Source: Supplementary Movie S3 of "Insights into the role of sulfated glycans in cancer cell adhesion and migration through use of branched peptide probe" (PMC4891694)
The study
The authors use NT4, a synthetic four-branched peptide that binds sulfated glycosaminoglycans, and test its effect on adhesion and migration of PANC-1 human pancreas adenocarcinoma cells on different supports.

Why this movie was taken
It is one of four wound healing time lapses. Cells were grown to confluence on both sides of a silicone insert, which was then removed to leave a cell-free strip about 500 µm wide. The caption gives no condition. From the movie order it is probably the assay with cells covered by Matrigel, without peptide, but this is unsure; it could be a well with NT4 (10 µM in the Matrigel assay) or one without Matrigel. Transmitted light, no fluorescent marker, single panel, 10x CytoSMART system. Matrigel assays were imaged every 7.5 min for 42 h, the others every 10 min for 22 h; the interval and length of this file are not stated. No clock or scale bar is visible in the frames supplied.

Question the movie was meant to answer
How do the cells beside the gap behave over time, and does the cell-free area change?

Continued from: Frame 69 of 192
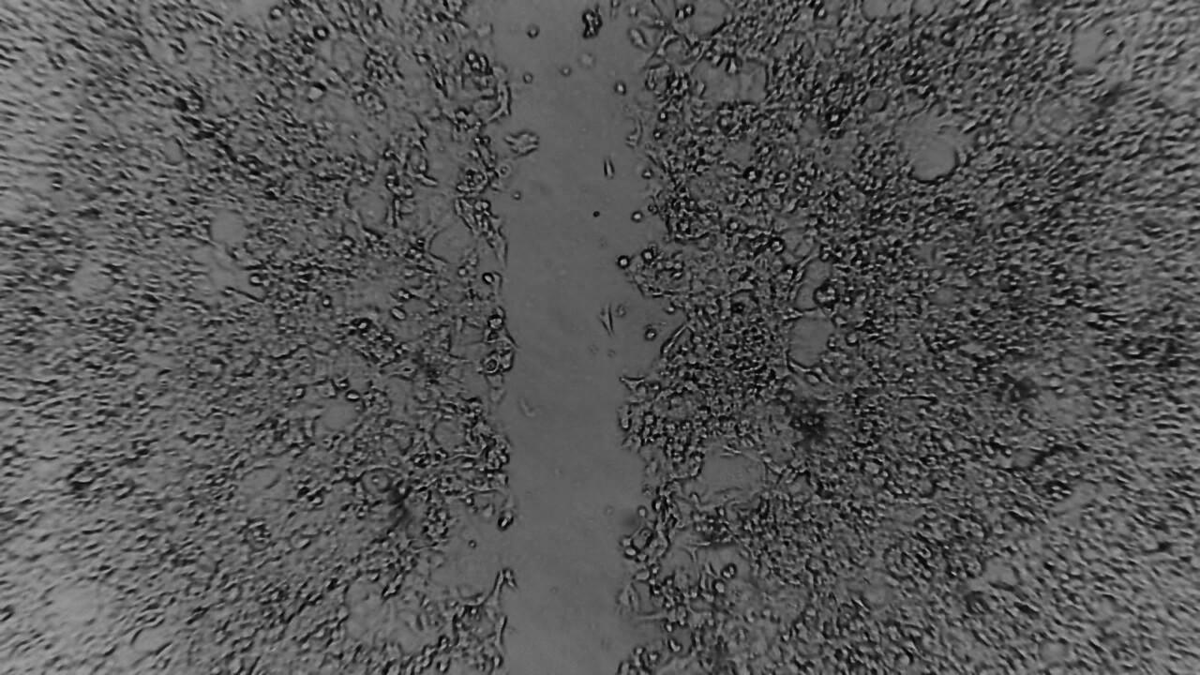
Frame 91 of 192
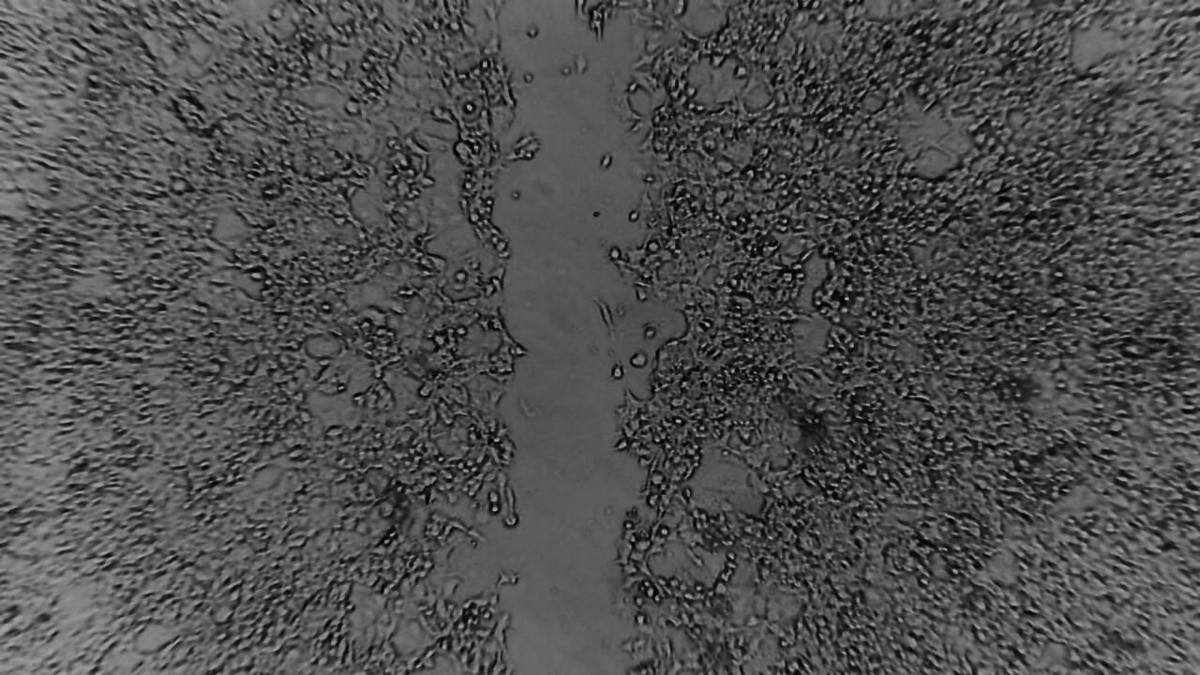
The PANC-1 sheets reorganise internally over roughly 3 to 3.5 h at the likely intervals, while the gap narrows by only some 5 to 9 per cent. Cell-poor patches become larger or better defined near both margins, bordered by curved rows of cells: a beaded ring surrounds one low in the right sheet, and a narrow cord separates another from the gap on the left. Such smooth outlines suggest actomyosin tension transmitted through cell-cell contacts and outweighing local adhesion to the support. Matrix-guided cord formation is possible, and very thin spread cells may cover some patches.

At the lower lip of the right bay, two cells leave the sheet one after the other. A pointed border cell first draws out into a short spindle, a second follows beside it, and by three quarters of the interval both are free, rounded and a cell length or more from the border. They detach singly, without pulling neighbours along, so their junctions give way more readily than those of the cells behind.

Deep in the left sheet, the thin process bridging two small patches disappears early, joining them as rounded cells appear at their edge. Cells then refill the lower part more slowly. Regrouping can therefore be faster, and reversible, than the quiet intervals suggested. Off the right border, a slender isolated cell above the bay shortens into an oval without crossing the gap.

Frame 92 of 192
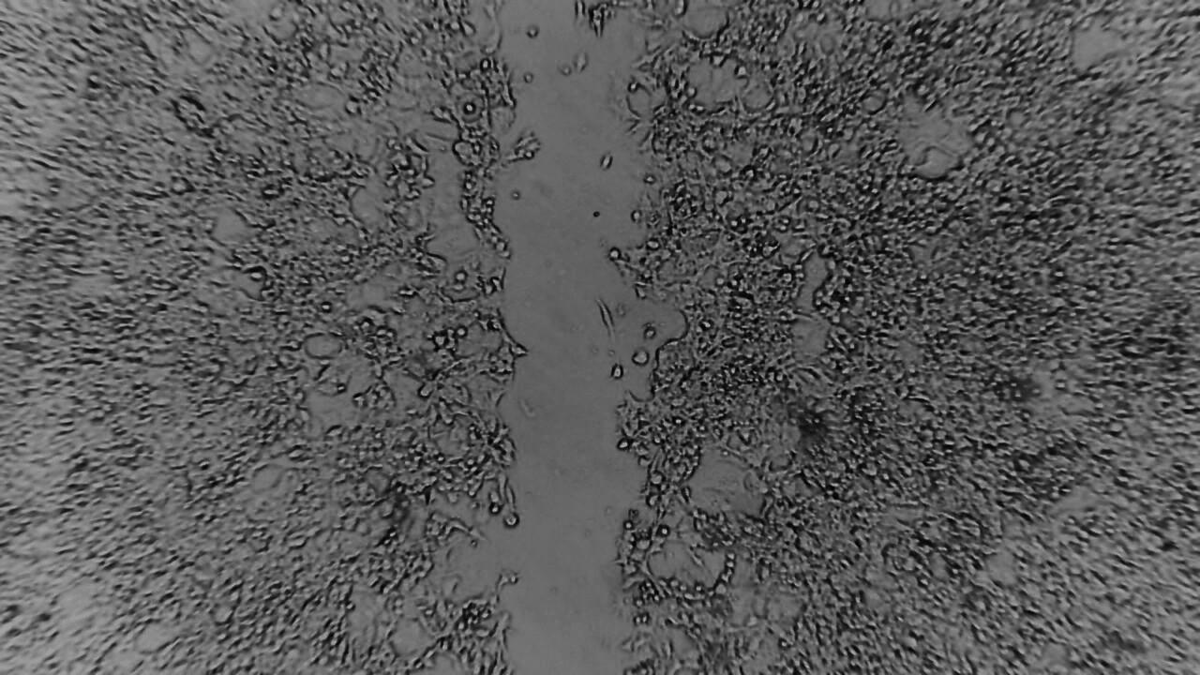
Neither PANC-1 sheet gains ground over this single interval, probably 7.5 to 10 min, and the regrouping seen over the last few hours is not visibly progressing at this timescale. The bay in the right border keeps its smooth, concave edge, and the cell-poor patches deeper in that sheet keep their outlines and neighbours. A concave margin held between firmer points is what line tension along a free edge would produce, probably from actomyosin coupled across cell junctions and balanced by anchored cells. Without an actin or myosin marker, that remains an inference; cells spread too thinly to see could lie beyond it.

The two detached cells at the bay mouth and the slender spindle nearby also stay in place. Just above the bay, one rounded border cell looks slightly more oval, perhaps from small cortical remodelling, but the difference is close to frame-to-frame variation. This pause does not reveal whether matrix, NT4 or weak intrinsic migration limits closure.

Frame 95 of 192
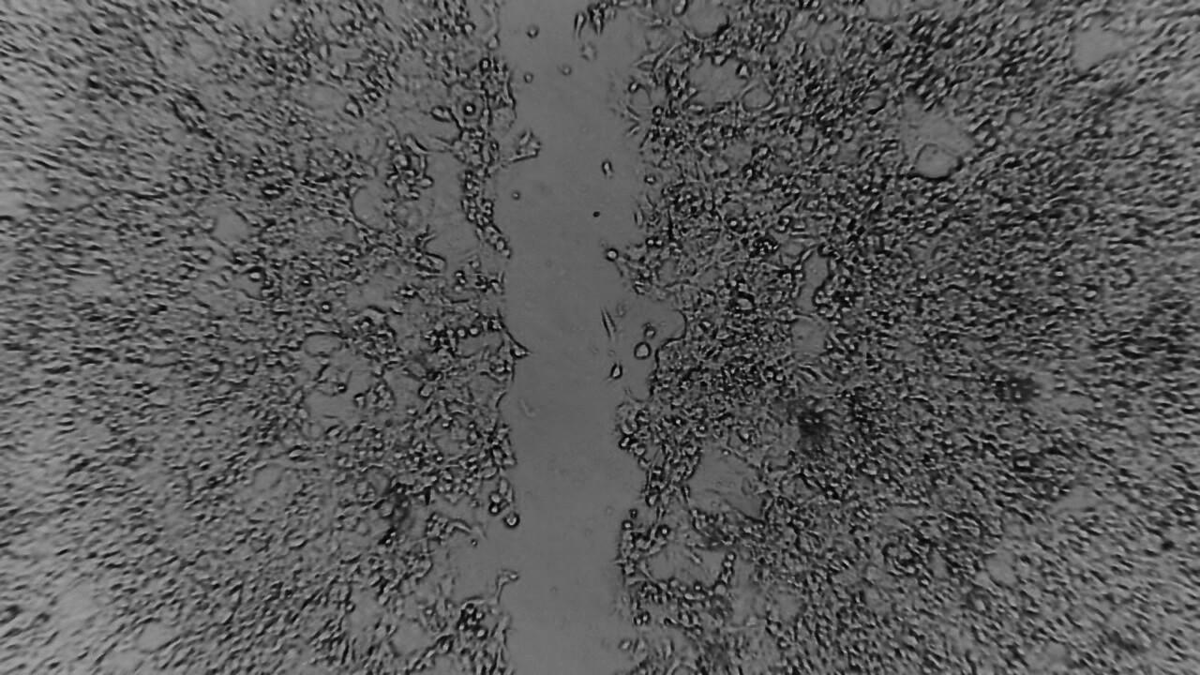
The PANC-1 cells make small local adjustments while the two sheets stay in balance, so the gap keeps its width over this interval, probably 22 to 30 min. In the right bay, the lower of two rounded cells shifts slightly toward the upper one until they nearly touch, while the concave border behind them barely changes. Short-range crawling or pulling through a thin, unseen process could explain this; approach rather than separation argues against a division here.

On the upper left border, a compact cell group projecting into the strip becomes broader and more angular, consistent with local spreading on new adhesions. Deep in the right sheet, a smooth oval outline becomes more distinct at the lower end of a cell-poor patch. This may be a small opening rounded by tension, or a thin or swollen cell. Patches deep in the left sheet keep their outlines, so regrouping remains local and slow.

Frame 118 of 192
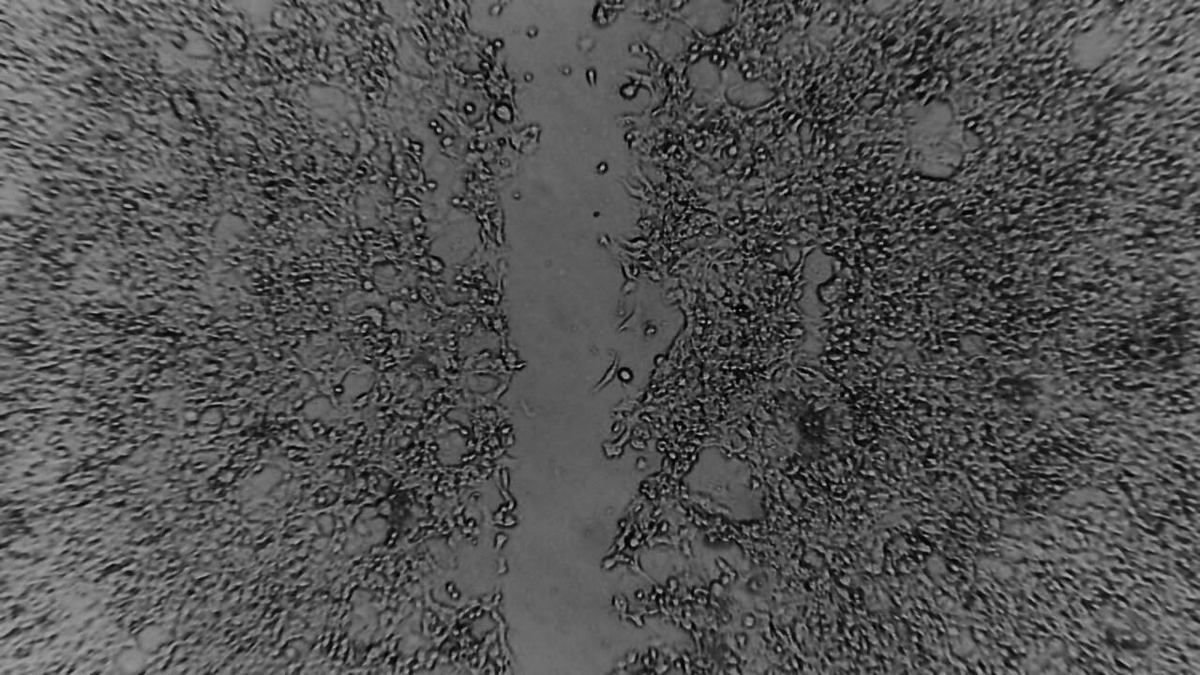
The PANC-1 sheets are still remodelling locally rather than migrating as fronts, but the right border now advances along most of its length, with the bay the main exception. Over roughly 3 to 4 h at the likely rates the gap narrows by some 5 to 8 per cent. Cells gather into pointed groups above the bay, and a shallow cluster pushes in low on that side. The left border nearly holds its line, with some lower edge cells lengthening along the margin, perhaps under edge tension.

Deep in the left sheet, one of two neighbouring cell-poor patches narrows to about half toward the end, while the other stays open and gains a sharp, curved rim. Spreading or crawling of bordering cells can therefore cover bare support in one place as tension holds it open next door. On the right, the low beaded ring loses its continuous outline as its cells regroup, while the patch above it gains a smoother, sharper rim.

In the bay, the two detached cells come together again: the upper one stretches, moves down beside the lower, and then abruptly becomes a compact, strongly refractile sphere, while its partner stays a thin spindle. This may be retraction or mitotic rounding; no division is visible yet.

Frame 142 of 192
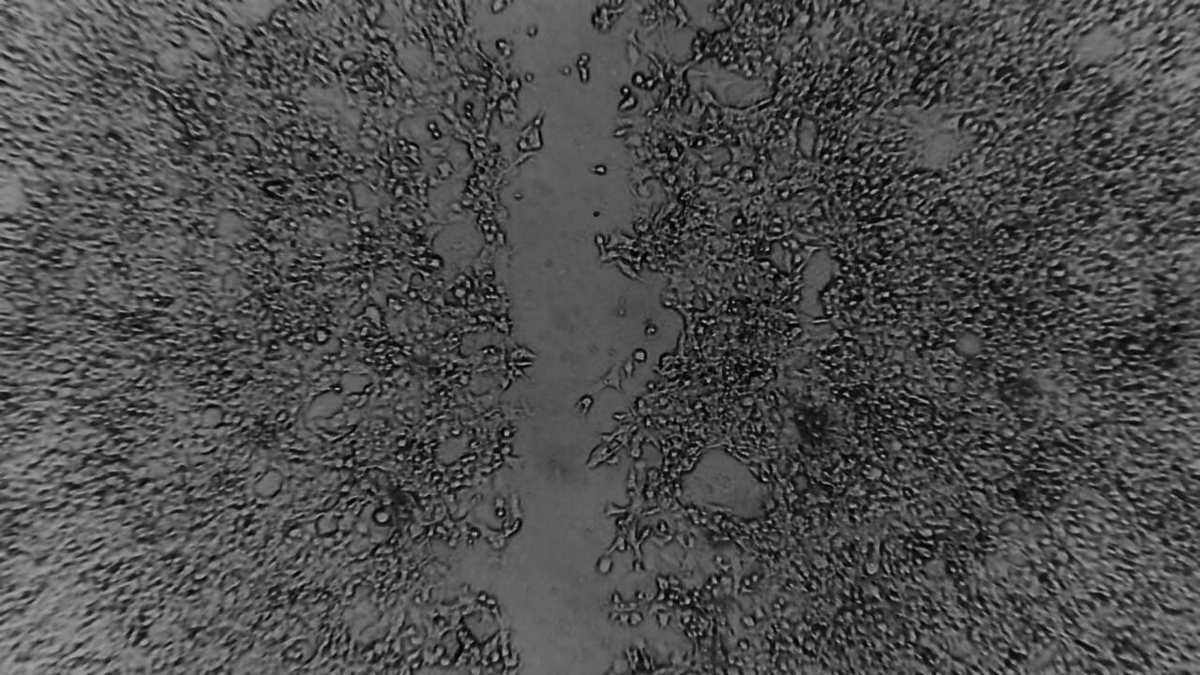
A PANC-1 cell divides at the bay mouth while border cells polarise more clearly toward the strip. The compact refractile sphere stays round for about the first third of this interval, stretches into a dumbbell, and separates into two touching round cells by about halfway. The dumbbell stage makes mitotic rounding followed by cytokinesis much likelier than a cell moving in. One daughter then dims and flattens while the other stays round. The neighbouring spindle shortens and shifts obliquely into the gap, showing slow single-cell movement.

Over roughly 3 to 4 h at the likely intervals the gap narrows by some 6 to 10 per cent, still unevenly. Small pointed groups project from the lower right margin and from above the bay. On the left, one upper border cell takes a broad, angular shape and another farther down fans out several points. Actin-driven protrusion with new integrin adhesions is the probable basis. The lower left margin recedes slightly as its strand regroups.

Deep in both sheets, some cell-poor patches shrink, including the lower part of the long right one, while others enlarge with smooth rims. Cell spreading and tension therefore appear to compete locally.

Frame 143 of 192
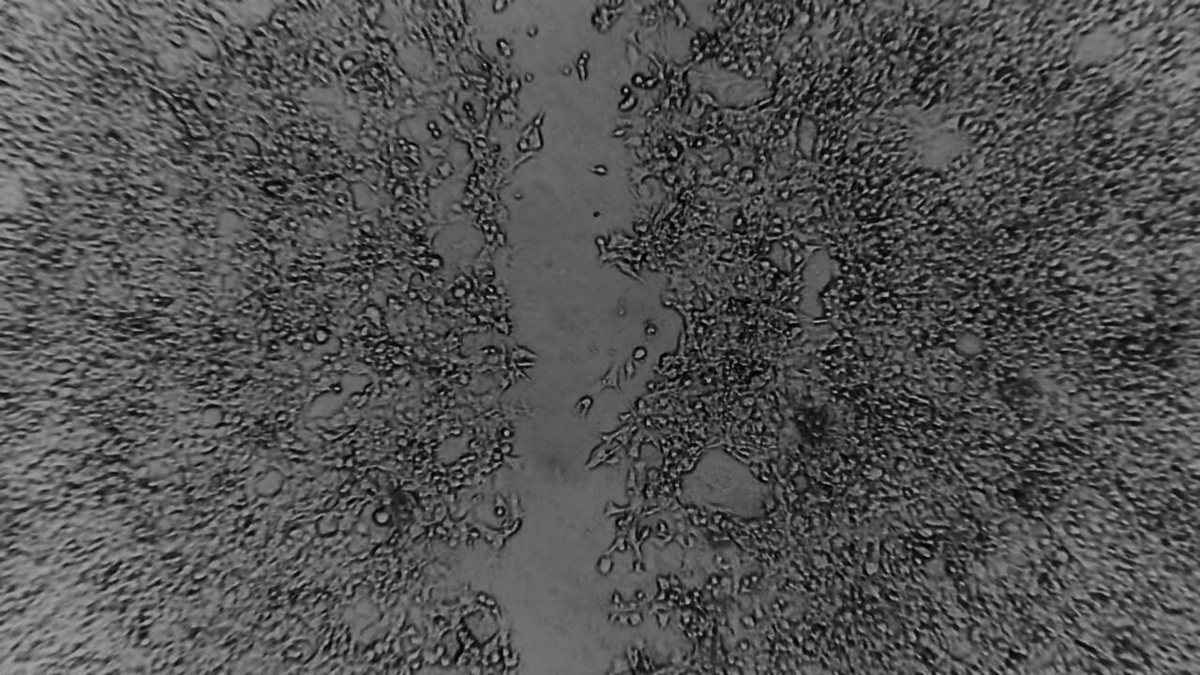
The PANC-1 sheets stay in near balance over this single interval, probably 7.5 to 10 min, and the gap does not measurably narrow. The pointed groups on the right border keep their reach into the strip, so these protrusions are stable enough to persist but are not yet pulling the cells behind them forward at a visible rate. Integrin adhesions probably hold their tips, while junctions to the sheet restrain their bodies.

At the bay mouth, the round cell and its neighbours keep their order. The low-contrast cell in that chain looks slightly more angular, perhaps from local spreading, but the change is close to frame-to-frame variation.

The large opening low in the right sheet keeps its smooth rim. Its interior carries faint mottling in the same place in both frames, so it may be partly covered by a very thin spread cell rather than being wholly bare; residue on the support is also possible. The pause does not help separate Matrigel, NT4 or intrinsically slow migration.

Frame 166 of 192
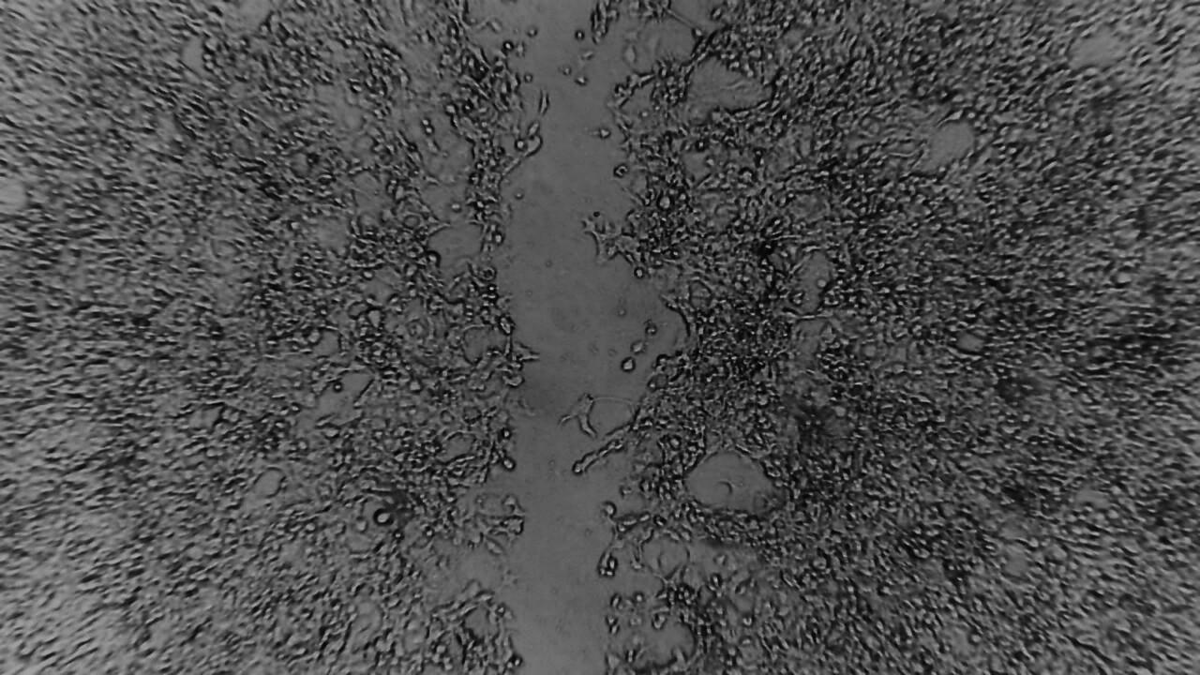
The PANC-1 cells now reach into the gap as small connected groups, and the gap narrows by roughly a tenth over this interval, probably 3 to 4 h. The upper left border and the right border below the bay contribute most, while the bay itself stays open. The pointed group on the lower right border lengthens into a narrow multicellular strand still joined to the sheet. A tip cell probably pulls through new integrin adhesions while junctions keep its followers attached, although the tip itself advances little.

At the bay mouth, a low-contrast, star-shaped cell already has a thin process tying it to the right border. It moves down until, past the middle of the interval, it touches the shortened spindle, and the pair then looks like one branched cell. The process stays attached and becomes arched, so the link is probably a trailing tether of this cell. The broad upper left border cell meanwhile narrows along its margin, so its earlier spreading did not become sustained advance.

Inside the large opening low in the right sheet, a very flat cell with a visible nucleus enters from the rim and crosses toward the far side, leaving a curved edge in view. This opening is therefore open to crawling cells and at times partly covered by one, although its rim stays smooth and domed.

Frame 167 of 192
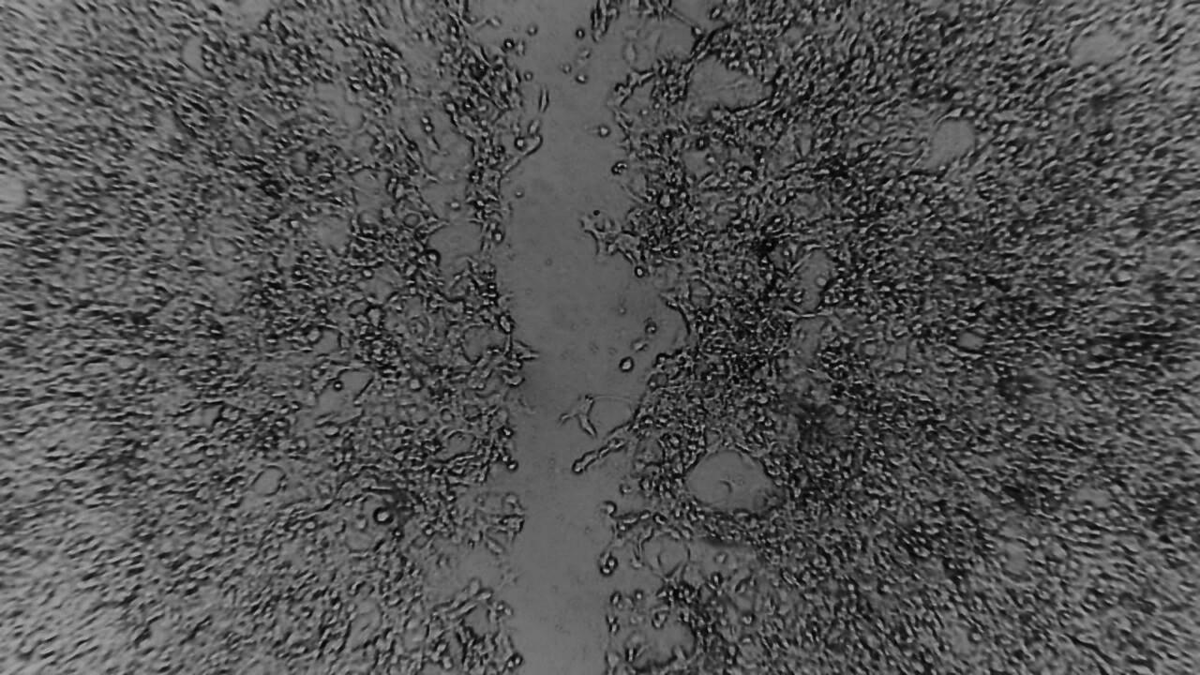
Neither PANC-1 sheet gains ground over this single interval, probably 7.5 to 10 min, and the groups reaching into the gap hold their positions. The branched pair at the bay mouth keeps its forked shape and its reach, so its points are probably anchored by adhesions rather than being replaced quickly. Its thin arched tether to the right border persists, which fits a process held at both ends; a brief jolt of the field makes smaller differences unreliable here.

The multicellular strand below stays joined to the sheet without lengthening, and the pointed group above the bay keeps its outline. The rounded cells in the bay do not travel. These extensions therefore outlast one interval and advance only slowly, which does not distinguish matrix resistance, NT4 or weak intrinsic migration.

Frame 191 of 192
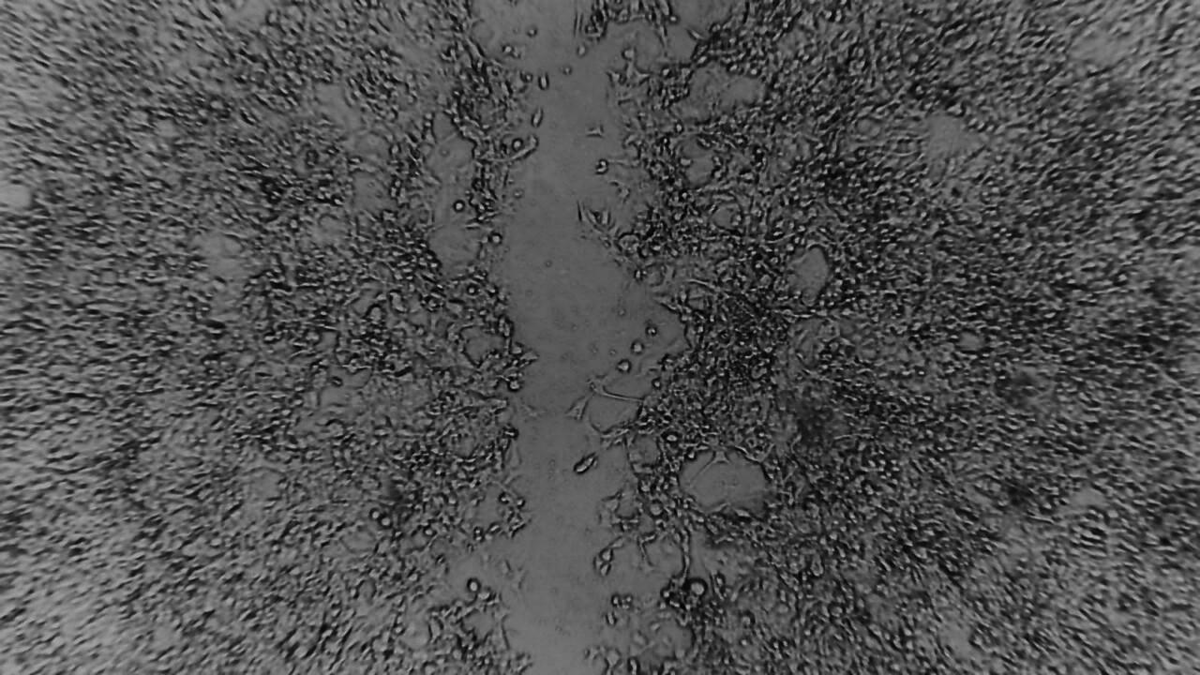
The PANC-1 sheets are still creeping together, by some 3 to 9 per cent of the remaining width in this interval, but a cell group that had advanced loses its connection. About a quarter of the way through, the multicellular strand on the lower right breaks up: its tip cell stays almost in place as a short, isolated oval while its followers regroup near the border. Tip adhesion and follower tension probably outlasted the junctions between them.

At the bay mouth, the arched tether straightens soon after the interval begins, as a process under tension would. The branched body then separates again into two, an upper cell on the tether and a lower one beside it, so it was two touching cells. Neither gains much ground. The group above the bay sharpens into spindles, consistent with continued polarisation.

In the large opening low in the right sheet, the curved line fades, and a thin star-shaped cell now sits at the rim with a long straight process across the corner. Elsewhere the patch behind the upper left border lengthens and a deeper one opens, while the small patches lower down partly fill. Spreading and contraction still offset each other within the sheets, leaving the condition undetermined. The frame count matches neither stated schedule at one frame per interval, so my earlier times are only approximate.

